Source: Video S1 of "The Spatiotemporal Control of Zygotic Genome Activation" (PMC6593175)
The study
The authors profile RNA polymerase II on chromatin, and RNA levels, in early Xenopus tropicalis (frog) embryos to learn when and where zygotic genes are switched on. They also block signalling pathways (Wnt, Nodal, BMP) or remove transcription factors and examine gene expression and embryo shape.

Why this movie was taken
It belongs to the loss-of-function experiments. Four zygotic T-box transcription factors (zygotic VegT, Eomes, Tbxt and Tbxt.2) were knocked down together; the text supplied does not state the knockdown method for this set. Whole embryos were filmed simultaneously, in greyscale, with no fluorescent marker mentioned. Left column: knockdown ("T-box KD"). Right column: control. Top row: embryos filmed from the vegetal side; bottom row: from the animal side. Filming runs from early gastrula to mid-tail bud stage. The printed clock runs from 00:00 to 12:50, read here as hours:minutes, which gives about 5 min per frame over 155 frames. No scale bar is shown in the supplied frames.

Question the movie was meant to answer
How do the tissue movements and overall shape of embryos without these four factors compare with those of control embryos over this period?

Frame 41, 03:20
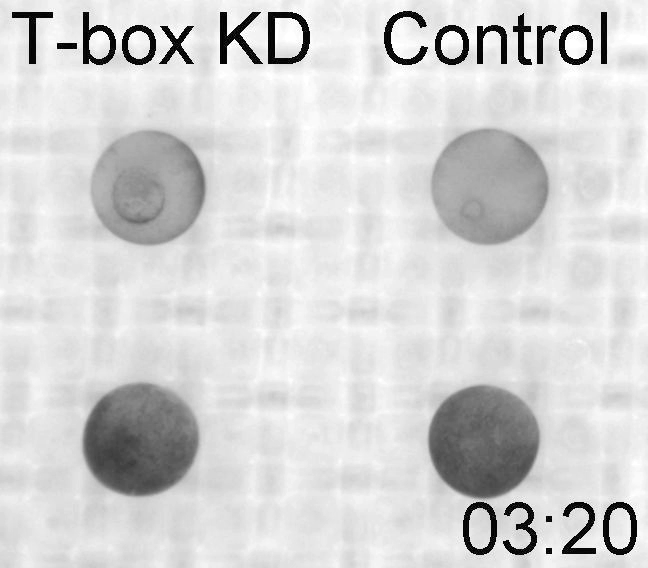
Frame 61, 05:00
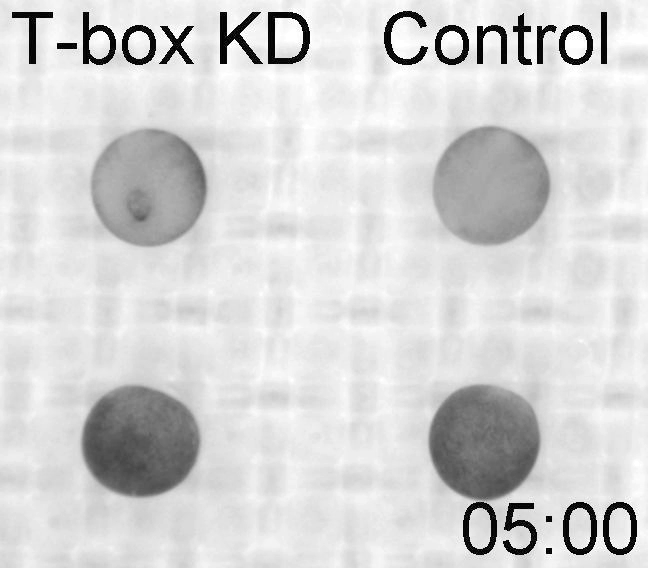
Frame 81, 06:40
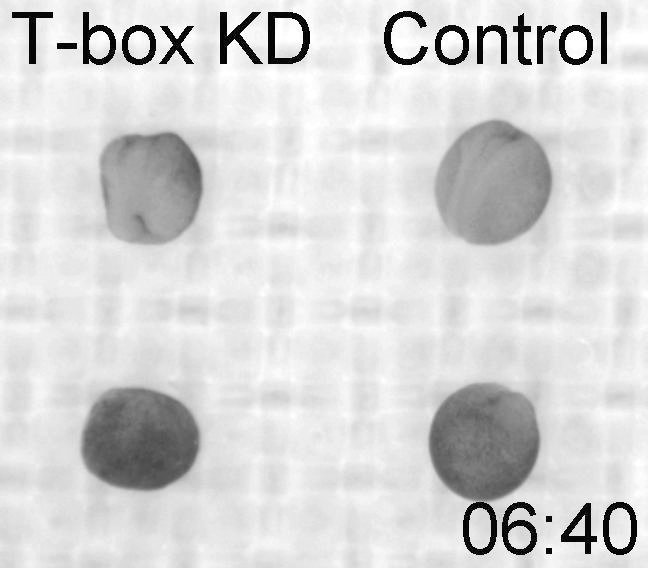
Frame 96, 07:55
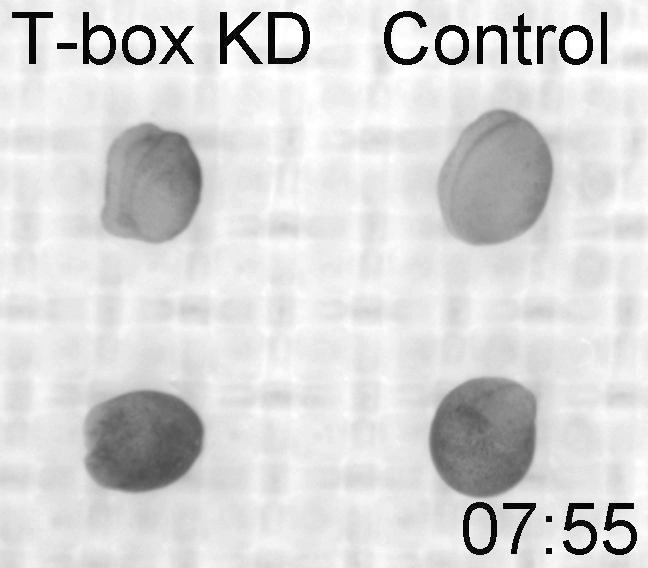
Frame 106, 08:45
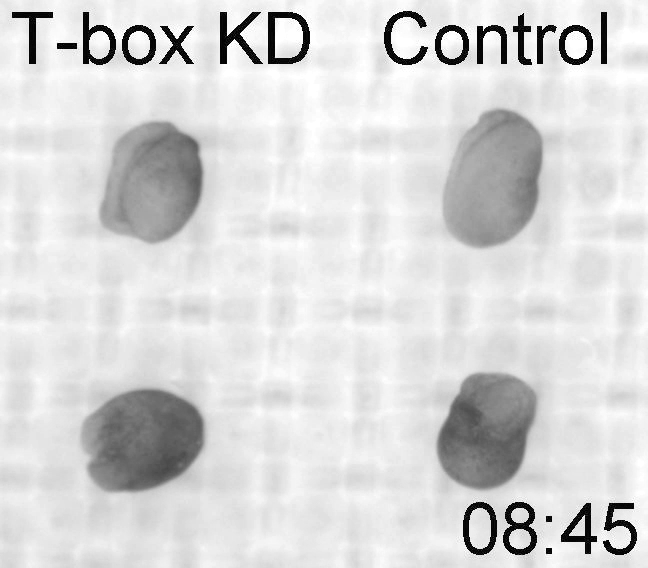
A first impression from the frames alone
Both knockdown embryos deflate early and nearly together, about three hours before the controls. Seen: after slow swelling, the animally viewed knockdown flattens from about 04:55 and the vegetally viewed one becomes angular and notched from about 05:15. Each loses roughly a tenth of its outline area while both controls keep enlarging. Two embryos in different orientations shrinking within about 20 min of each other argues against a chance wound or tilt. Established: early frog embryos hold fluid in a blastocoel and then in an archenteron. Inference: one of these cavities loses fluid early, perhaps because T-box-dependent tissue around the blastopore fails to seal it, or because a persistent blastocoel fails. The background does not mention deflation, and a gastrulation delay alone would be expected to postpone such an event.

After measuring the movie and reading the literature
Knockdown frog embryos sag three hours early
In this single movie, both of the two frog embryos lacking four T-box proteins quickly lost about a tenth of their outline area more than three hours before the two control embryos had their own sharper collapse; why they did so was not tested.

Cause first: it is untested. The movie has no dye, no depth and two embryos per condition.

What is seen is clear. In 2 of 2 knockdown embryos, and 0 of 2 controls, steady growth ends in a rapid fall of outline area. The animal-view knockdown drops 2.8% in one frame after 04:50 and 8.3% in all; the vegetal-view one starts after 05:15 and loses 11.0%. Scatter is about 0.1%. The falls survive three thresholds and a threshold-free edge measure, with stable background and no drift to explain them. The two controls swell until 08:20-08:25 and then lose 14-16%, twice as fast. The knockdowns lead by 3 h 30 and 3 h 10.

The control event fits the known collapse of the archenteron: in Xenopus laevis, fluid is kept until after stage 20 and then released through the blastopore. Holding it needs contraction at the ends of the blastopore slit; a Rho-kinase inhibitor releases fluid early without raising pressure. In the one knockdown whose blastopore can be seen, shrinkage begins while the pore is still an oval with plug, and goes on as it narrows to a slit. The control pore was a dot by about 03:55. This combined knockdown is reported to impair gastrulation and abolish mesoderm. A weak seal is therefore plausible, about 40%.

Several measurements do not favour it. The pore was wider for hours without sagging, and no opening or outflow is visible. The early fall is slower than the controls'. The animal-view knockdown drifts in texture and shrinks again by 13% between 09:10 and 11:35, while the vegetal-view one grows 6%. So outline area also changes for reasons other than fluid loss, and "already empty" cannot be claimed. It remains true that neither knockdown falls sharply at the control event (+0.1% and -1.1%). A persistent blastocoel (25%), shape change without volume loss (20%) and injection damage (12%) stay open.

The source paper cites the video for impaired gastrulation movements. Figure 2 shows this knockdown only as transcriptomes, and Figure S2 and the supplementary legends add no morphology. Ten searches of open papers by title and abstract found no early deflation in T-box-depleted embryos. Since collapse and its early release are both known (PMC10182286), this is a new case of a known kind, in two embryos. Dye in each cavity, filmed in injected controls, knockdowns and rescued siblings, would decide.

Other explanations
1. A persistent blastocoel drains or fails (about 25%). For: gastrulation is impaired in this knockdown (PMC3791401), so the blastocoel may not be displaced; the animal-view embryo dents first. Against: no rupture is seen; the cavity is not imaged.
2. Shape change, rolling or internal redistribution without volume loss (about 20%). For: only a projection is measured; surface texture moves in the animal-view embryo; that embryo later loses 13% gradually, in a phase that looks like ordinary shape change; neural folds follow. Against: a near-sphere that only rolls keeps its area; the 2.8% one-frame step is abrupt; the vegetal-view embryo shrinks 11% while its surface moves 0.2 px or less; two views both lose area.
3. Injection wound or morpholino toxicity (about 12%). For: n = 2, and the movie does not state whether its controls were injected; bright specks appear on the edge of the animal-view knockdown from about frame 61. Against: specks come after the first drop, no torn epidermis is seen, and both embryos go on to form neural folds.
4. Medium change, handling or imaging fault (about 3%). Against: stable background, unaffected neighbours, asynchronous onset.

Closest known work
PMC10182286 (opened), Kato and Inomata 2023, X. laevis: nearest. Same: sudden collapse by archenteron fluid release in normal late neurulae, and early release when the blastopore seal is weakened. Differs: drug at stage 18, brief, then normal collapse; no T-box knockdown in the passages read. Left as new: an early outline drop in 2 of 2 T-box knockdown embryos, beginning, where visible, before the blastopore has closed to a slit.
PMC3791401 (opened in passages), Gentsch et al. 2013: the same combined T-box knockdown in X. tropicalis impairs gastrulation and abolishes mesoderm; no deflation in the passages read; figures not viewable.
PMC5896886 (searched for collapse, deflat, fluid, leak; no match): blastopore closure forces.
Tuft 1962 and Brown 1941 are known only as citations in PMC10182286, not opened.

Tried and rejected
Automatic segmentation of the blastopore failed twice: a check picked up the embryo rim, a check found no usable region; its state is judged by eye from checks. The fixed-box pit darkening in a check (depth 41 at frame 47, 57 at 59, 68 at 65, 74 at 68) starts before the area drop and mixes plug and shading, so it is not evidence of opening. One script stopped on an argument error after the area results and was rerun. The single threshold of a check failed on the pale control in early frames and was replaced. A splice or lighting step was rejected. A wound was looked for and not found at this resolution. Volume was not calculated because the third axis is unseen. The earlier claim that the fluid had already gone because no second fall follows is withdrawn as too strong: the animal-view knockdown shrinks slowly later.

